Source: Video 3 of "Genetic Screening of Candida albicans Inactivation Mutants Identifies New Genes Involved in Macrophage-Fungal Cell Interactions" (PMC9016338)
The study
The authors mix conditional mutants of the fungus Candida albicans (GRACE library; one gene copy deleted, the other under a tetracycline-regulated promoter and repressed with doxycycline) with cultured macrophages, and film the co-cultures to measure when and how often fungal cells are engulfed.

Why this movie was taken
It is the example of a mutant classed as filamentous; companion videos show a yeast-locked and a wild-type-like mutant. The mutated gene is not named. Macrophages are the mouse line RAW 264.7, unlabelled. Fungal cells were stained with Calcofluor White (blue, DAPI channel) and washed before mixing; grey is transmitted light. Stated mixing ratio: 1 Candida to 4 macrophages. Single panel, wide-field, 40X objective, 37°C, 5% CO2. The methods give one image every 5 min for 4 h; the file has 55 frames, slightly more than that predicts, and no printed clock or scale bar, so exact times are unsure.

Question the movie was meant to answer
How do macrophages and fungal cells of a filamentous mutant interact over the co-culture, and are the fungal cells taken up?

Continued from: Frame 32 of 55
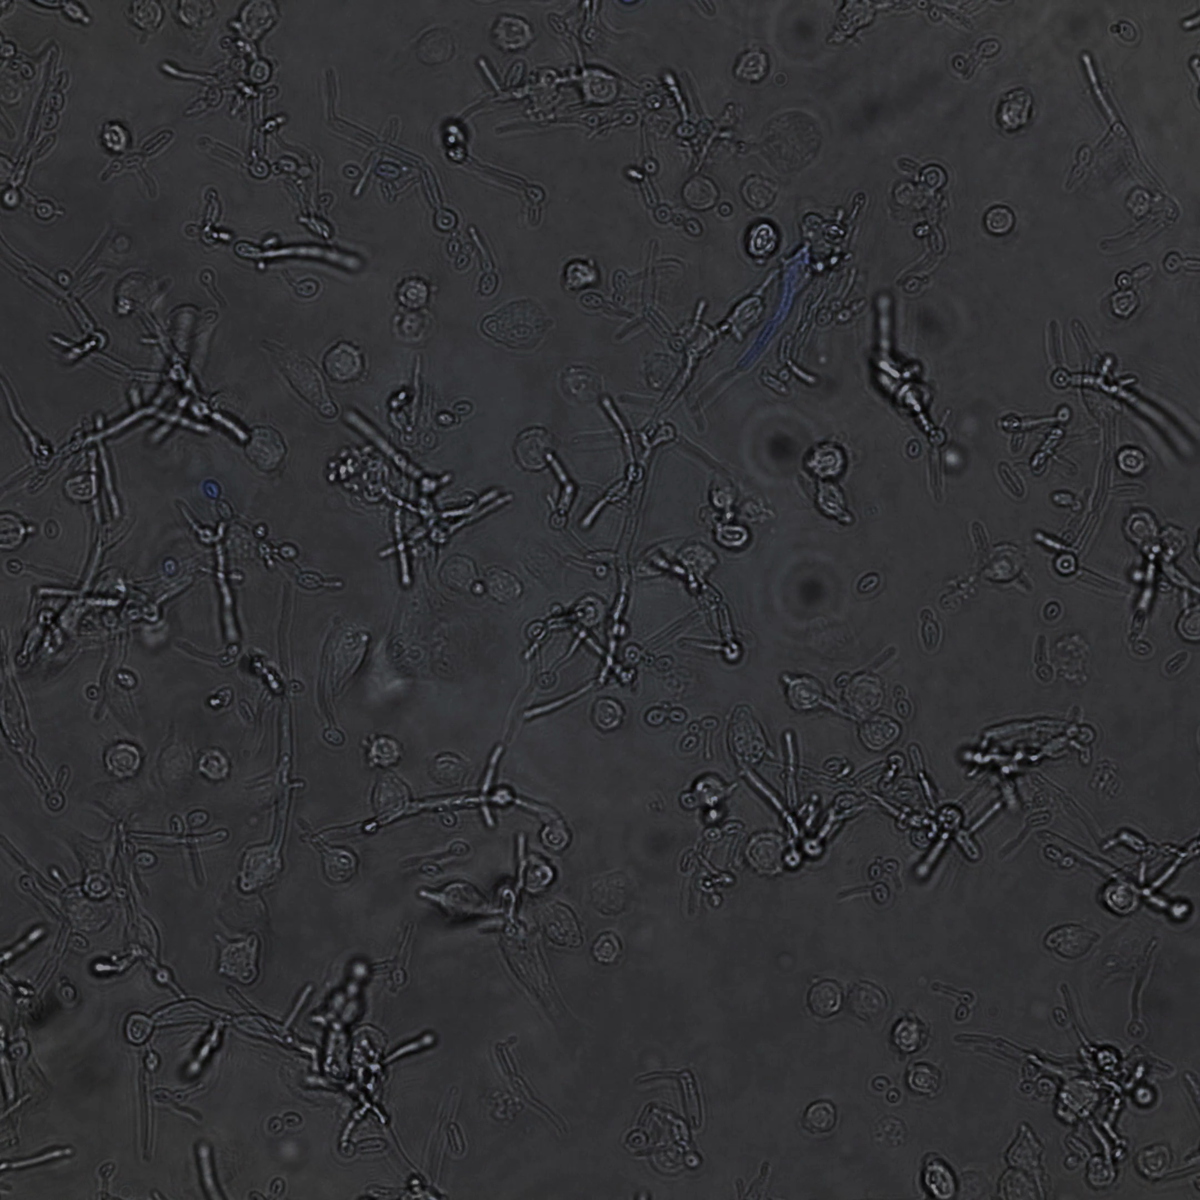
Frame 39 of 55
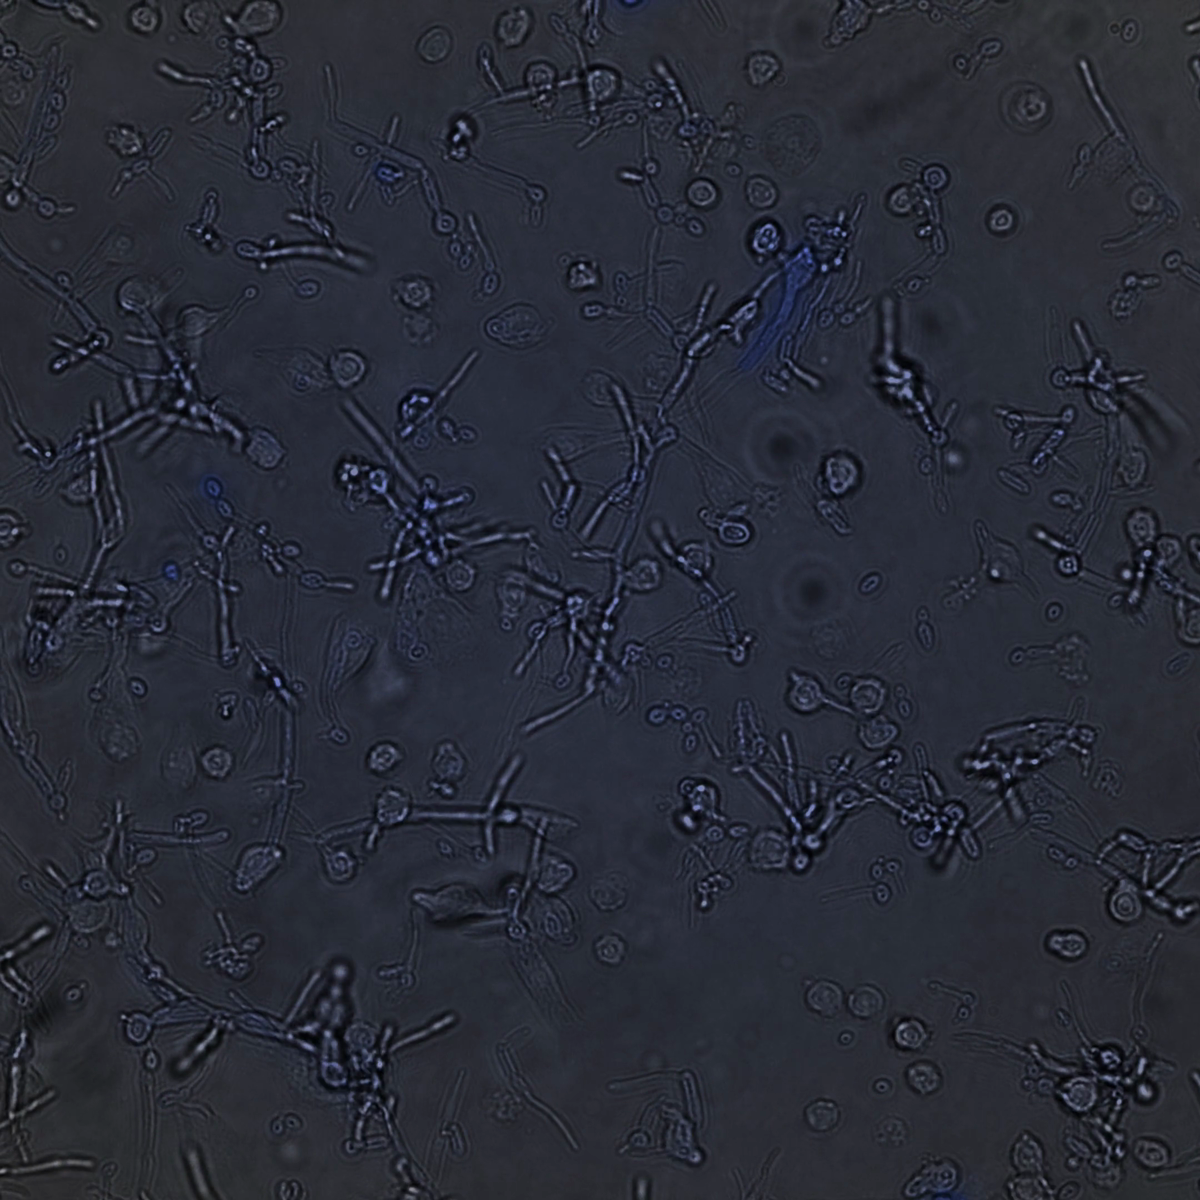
The fungus grows past and out of the macrophages that hold it. On the nearly horizontal filament, the rounded macrophage at the branch tip slides along the branch from about frame 33 and flattens into a thin sleeve, yet the tip pokes beyond it by about frame 37. Right of centre, the macrophage with a tube pressing on its edge loses most of its cytoplasm from around that tube between about frames 34 and 38, leaving a short fungal chain whose bent tip then begins to lengthen. That fits uptake followed by outgrowth, although the macrophage could simply have withdrawn. The macrophage holding the probable yeast also gains a small projection by about frame 37, perhaps a new bud or tube.

The macrophage on the short bent filament loses its rounded body after about frame 35 and spreads as a thin sheet toward the central filament. In the clump left of centre, the grape-like macrophage draws into a compact, refractile mass, fitting continued injury, with fungal arms outside. Just above it, a straight rod tilts away from its macrophage. Nearer the centre, rounded macrophages now flank a clump whose arms have splayed out, suggesting recruitment.

The bulb on the sleeved filament has not advanced, and no long filament is clearly enclosed.

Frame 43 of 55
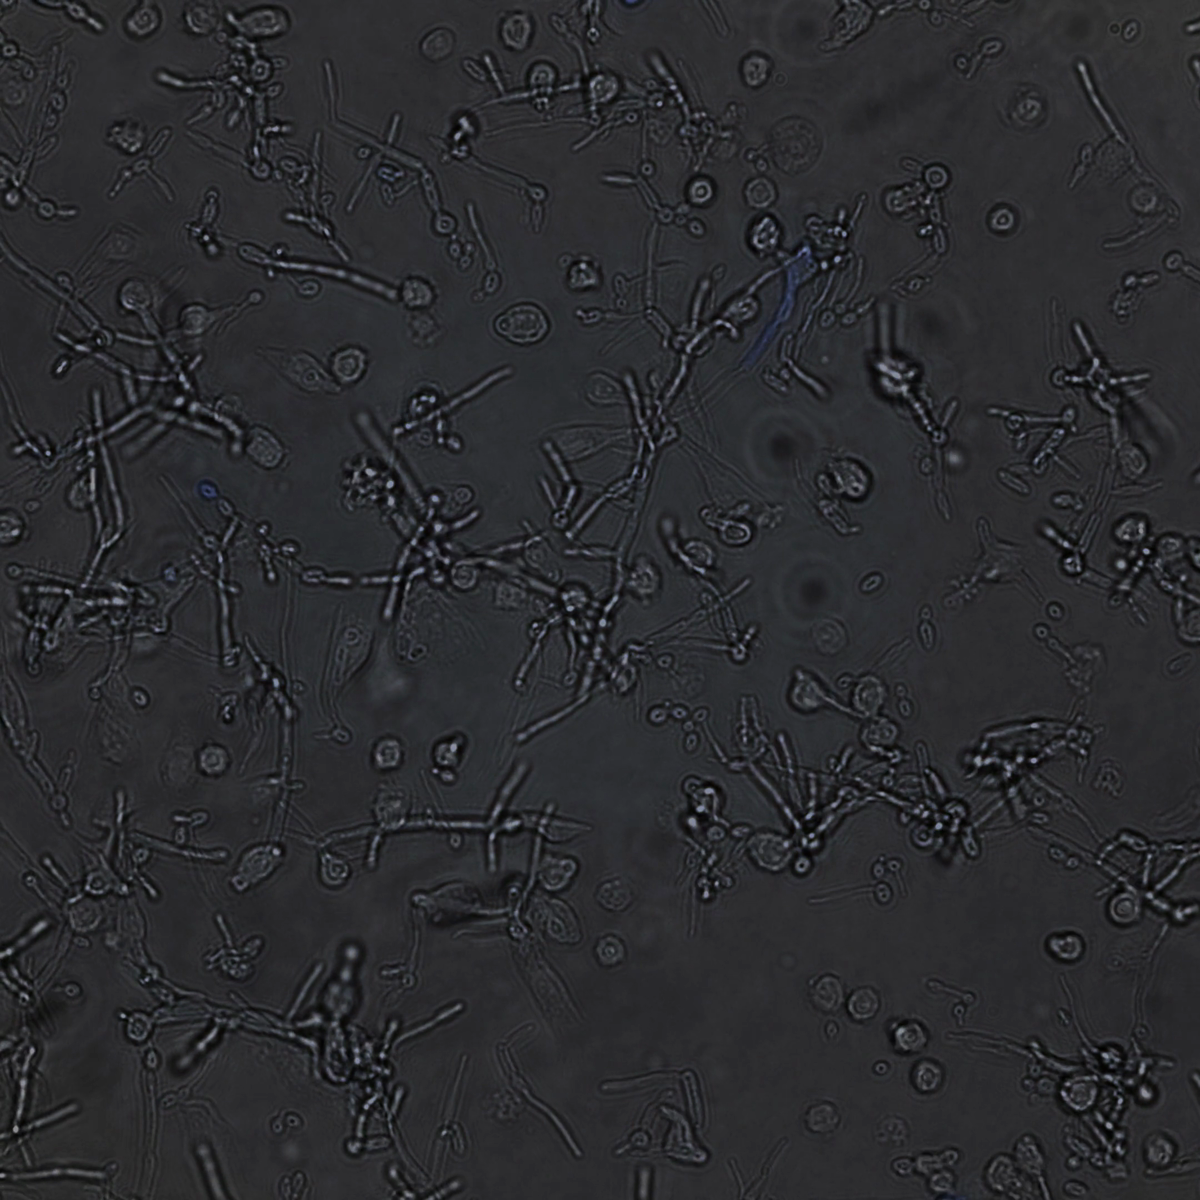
The fungus is still growing and meeting new neighbours, while at least one macrophage stays in poor shape. In the clump left of centre, the grape-like macrophage remains a coarse cluster with fungal arms outside it; so lasting a change favours blebbing and injury over simple contraction, though death is unproven without a viability dye. Right of centre, the fungal chain left as its macrophage thinned extends its bent tip further, so it is alive after that contact. Beside the macrophage holding the probable yeast, thin lines now run out toward the neighbouring branch, possibly a tube growing from it.

The left-centre clump turns by frame 43, bringing one arm toward the neighbouring central clump; growth and traction may both contribute. Above it, the straight rod keeps leaning over beside its macrophage. Farther up, a nearly horizontal tube comes level and its end meets a rounded macrophage, a new tip contact through growth, settling or both.

On the nearly horizontal filament, a short downward branch beside the macrophage on the shaft lengthens, so contact has not stopped branching there. The bulb on the sleeved filament has not advanced, and uptake of long filaments still looks incomplete.

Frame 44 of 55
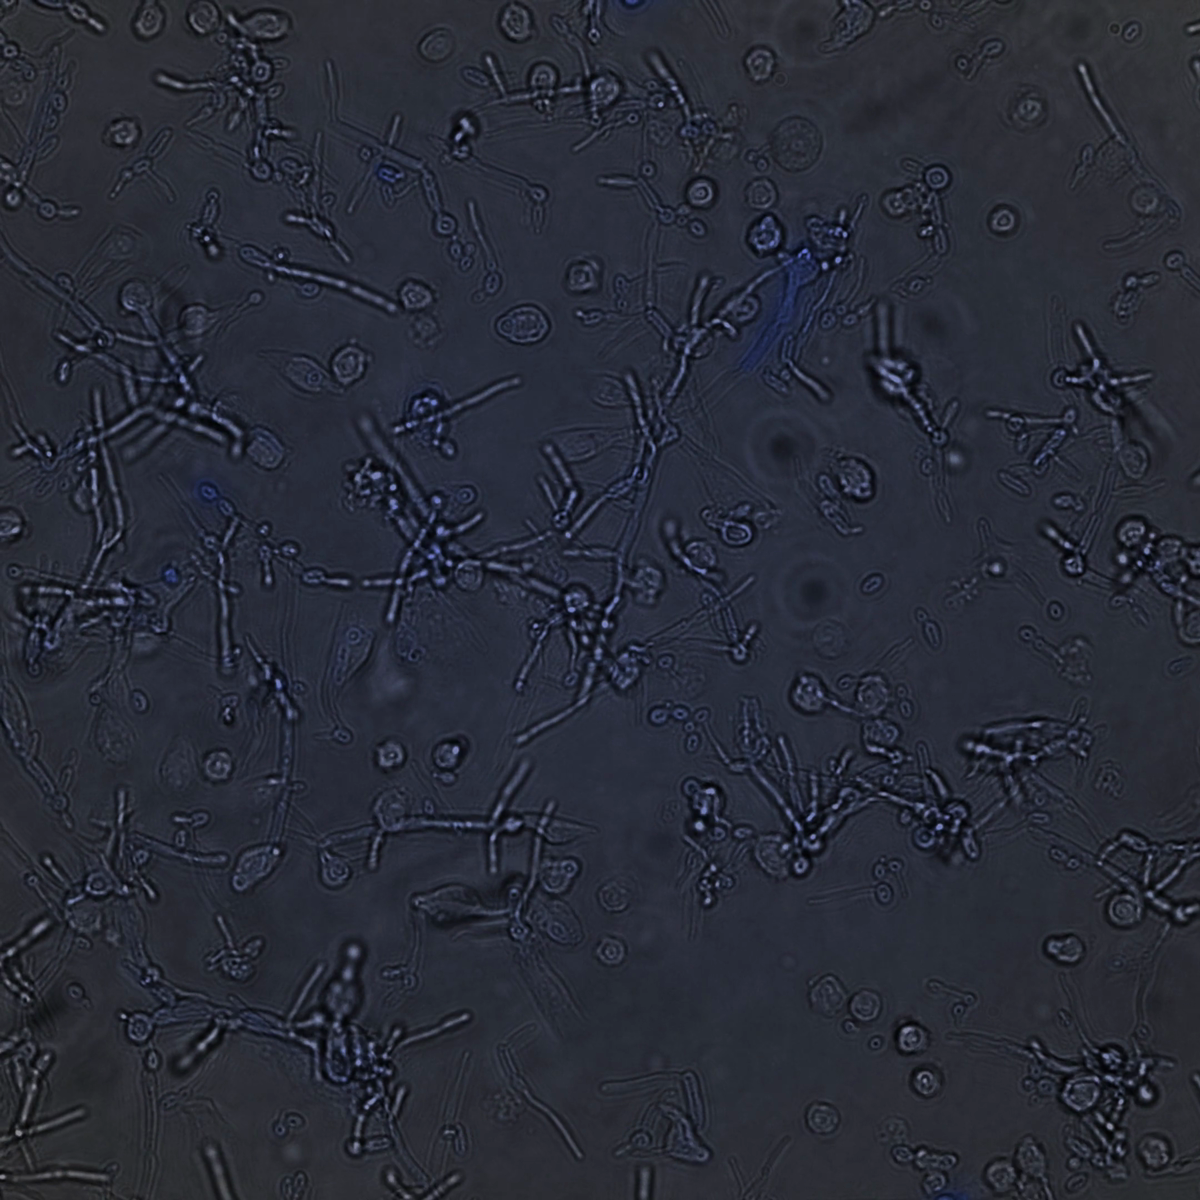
The macrophages keep adjusting their shape without closing over more fungus. Right of and below centre, a teardrop-shaped macrophage draws its cytoplasm back into a rounder body within one interval, while a thin strand still links it to the neighbouring cell cluster. It probably contracted its cortex while keeping its attachment, although the strand could be a fungal tube rather than a retraction fibre.

Right of centre, the short fungal chain that emerged as its macrophage thinned now shows an upper segment standing clear of the lemon-shaped macrophage beside it, and its bent lower tip is a little longer. The macrophage moving off the chain, or the chain rolling, could expose that segment; either way the fungus continues to grow after contact.

Left of centre, the grape-like macrophage stays coarse and now lies stretched toward the clump, consistent with continuing injury, but death remains unproven. The straight rod above it leans slightly further. The Calcofluor rise includes empty background, so it reports neither new chitin nor uptake.

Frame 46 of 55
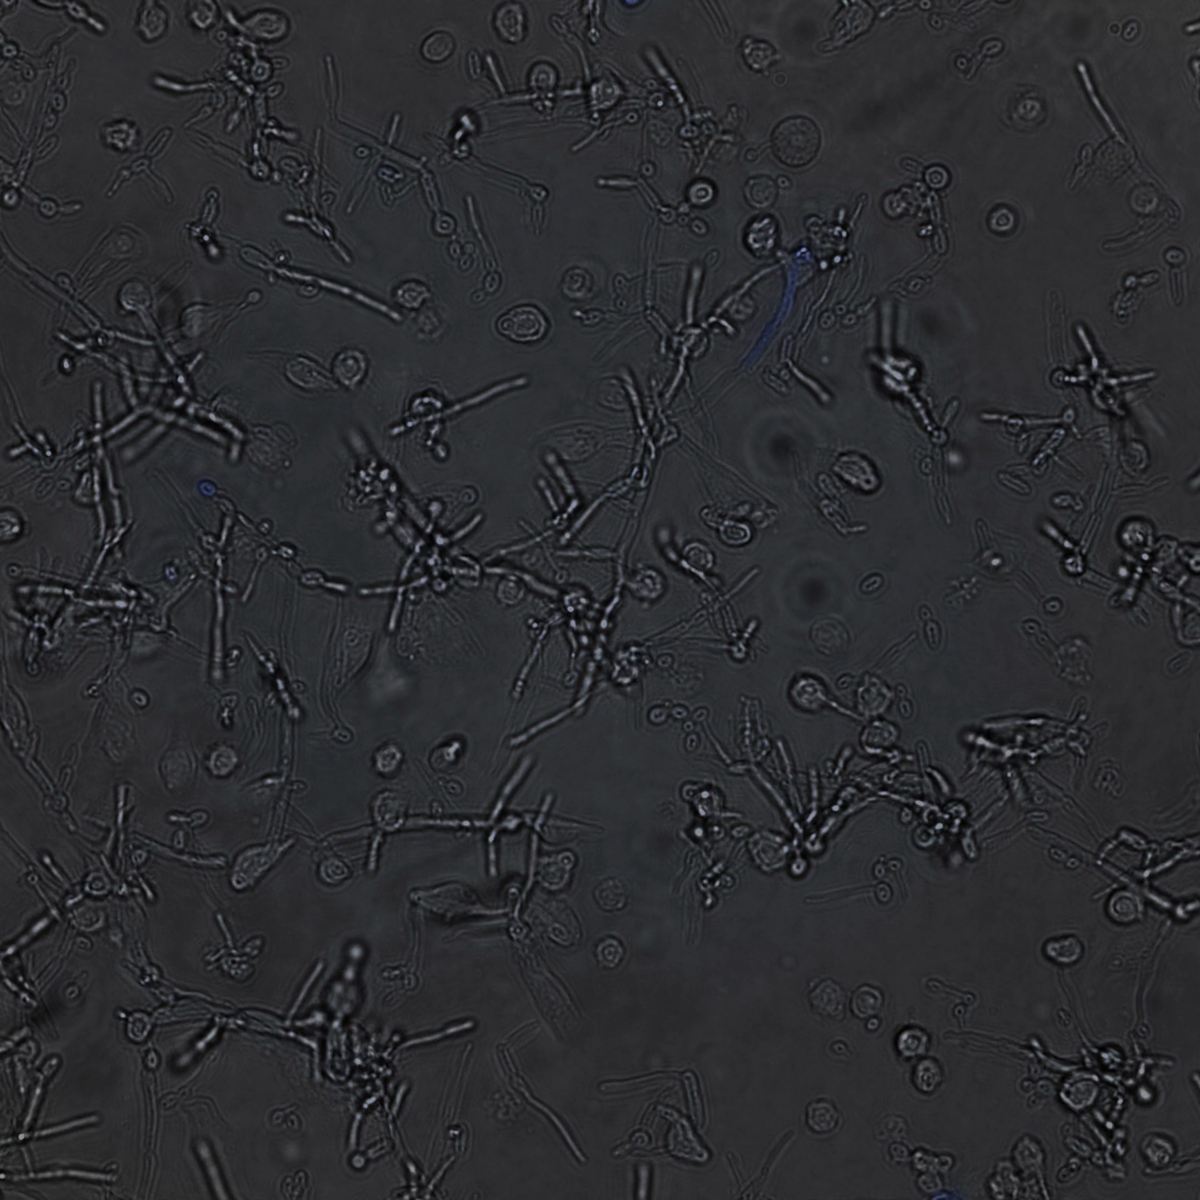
A new branch begins to grow out of the most completely held mother cell. On the sleeved filament, the bulb at the mother-cell end carries a bright point on its side, and by frame 46 a narrow process projects from there alongside the shaft. It is probably a fungal branch leaving the partly closed cup, although a macrophage process is not yet excluded.

Macrophages elsewhere keep reshaping. Beneath the clump left of centre, one rounded macrophage stays against the branches while a flattened one farther along the tube to the central clump gathers into a rounded body, so cells there contract rather than travel. At far left, the compact macrophage meeting the tip of a thick branch becomes faint and ragged-edged, leaving the tip better exposed; it has probably flattened, though injury or a change in depth could look similar. The grape-like macrophage remains coarse beside the leaning rod, with death still unproven. Right of centre, the lemon-shaped macrophage lengthens again, fitting continued cortical remodelling.

A narrow tube near the upper clump retains Calcofluor as the background haze drops; this marks chitin-bearing wall but does not show uptake.

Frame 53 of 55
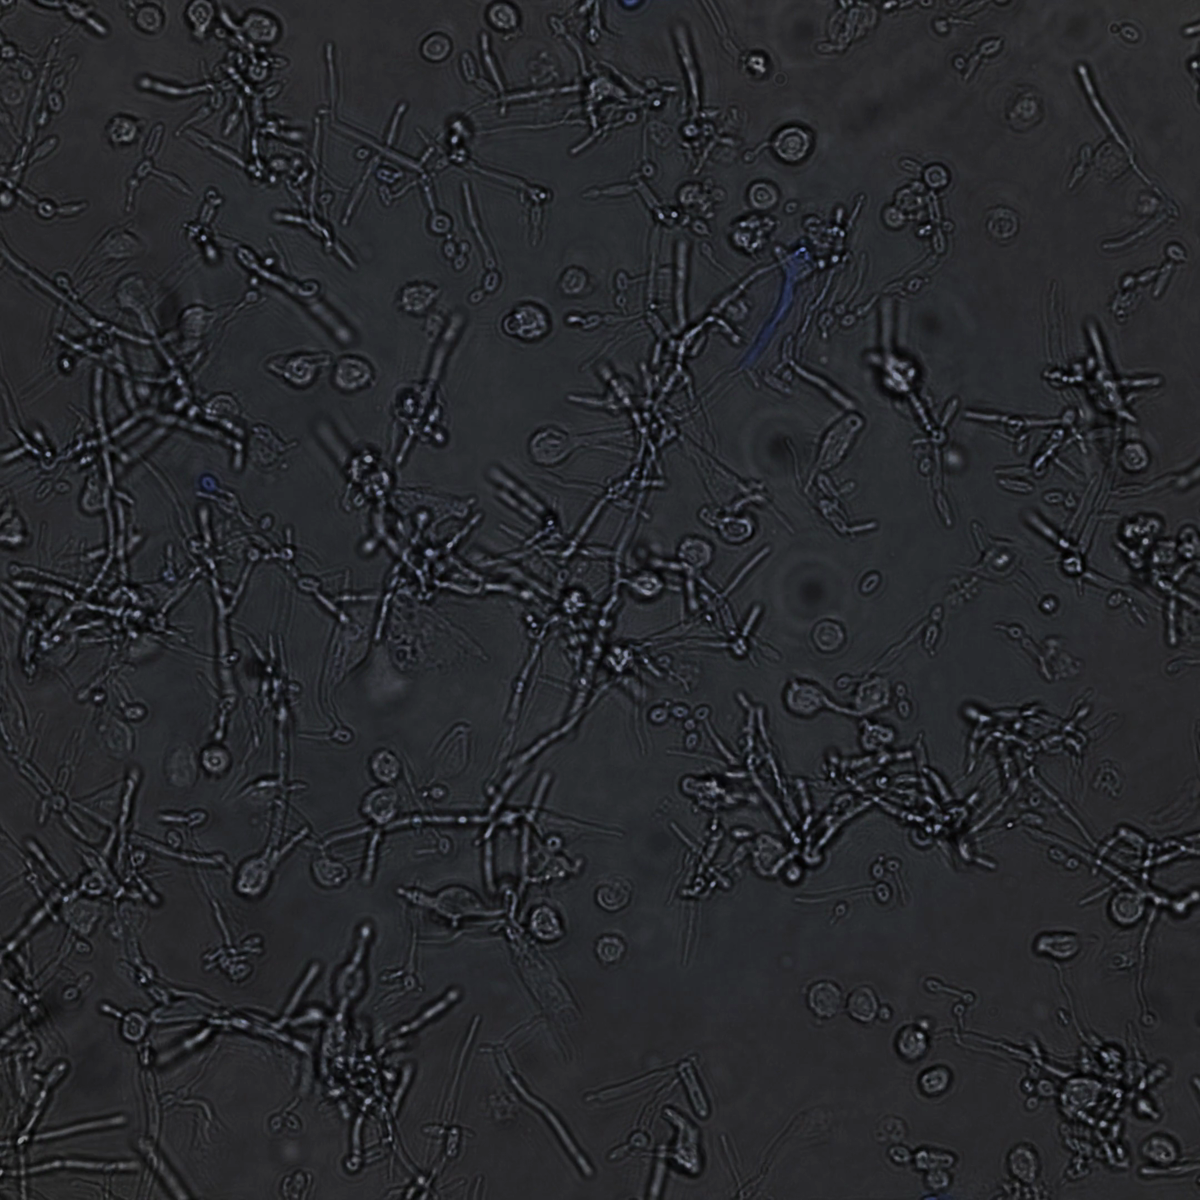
The fungus is now linking its filaments into a wider network and growing out of a macrophage's hold. From the bulb on the sleeved filament, the narrow process has become a straight, blunt-ended tube, which favours a fungal branch over a retraction fibre. From the central clump, the lowest arm lengthens until it meets or overlaps the branched filament below, mainly from about frame 49, and higher up several arms now fan out. Tip growth and branching probably drive this, with some pivoting.

The macrophages respond unevenly. Beside the upper central filament, a faint, flattened cell gathers into a rounded body on a thin tether, probably contracting while keeping one attachment. Below the central clump, a compact rounded cell instead spreads into a thin outline. Right of centre, the lemon-shaped macrophage stretches between a filament tip and a short fungal chain. The straight rod left of centre pivots nearly upright, its tip only briefly meeting a macrophage, so that encounter did not become uptake.

The grape-like macrophage stays coarse, and no long filament is clearly enclosed.

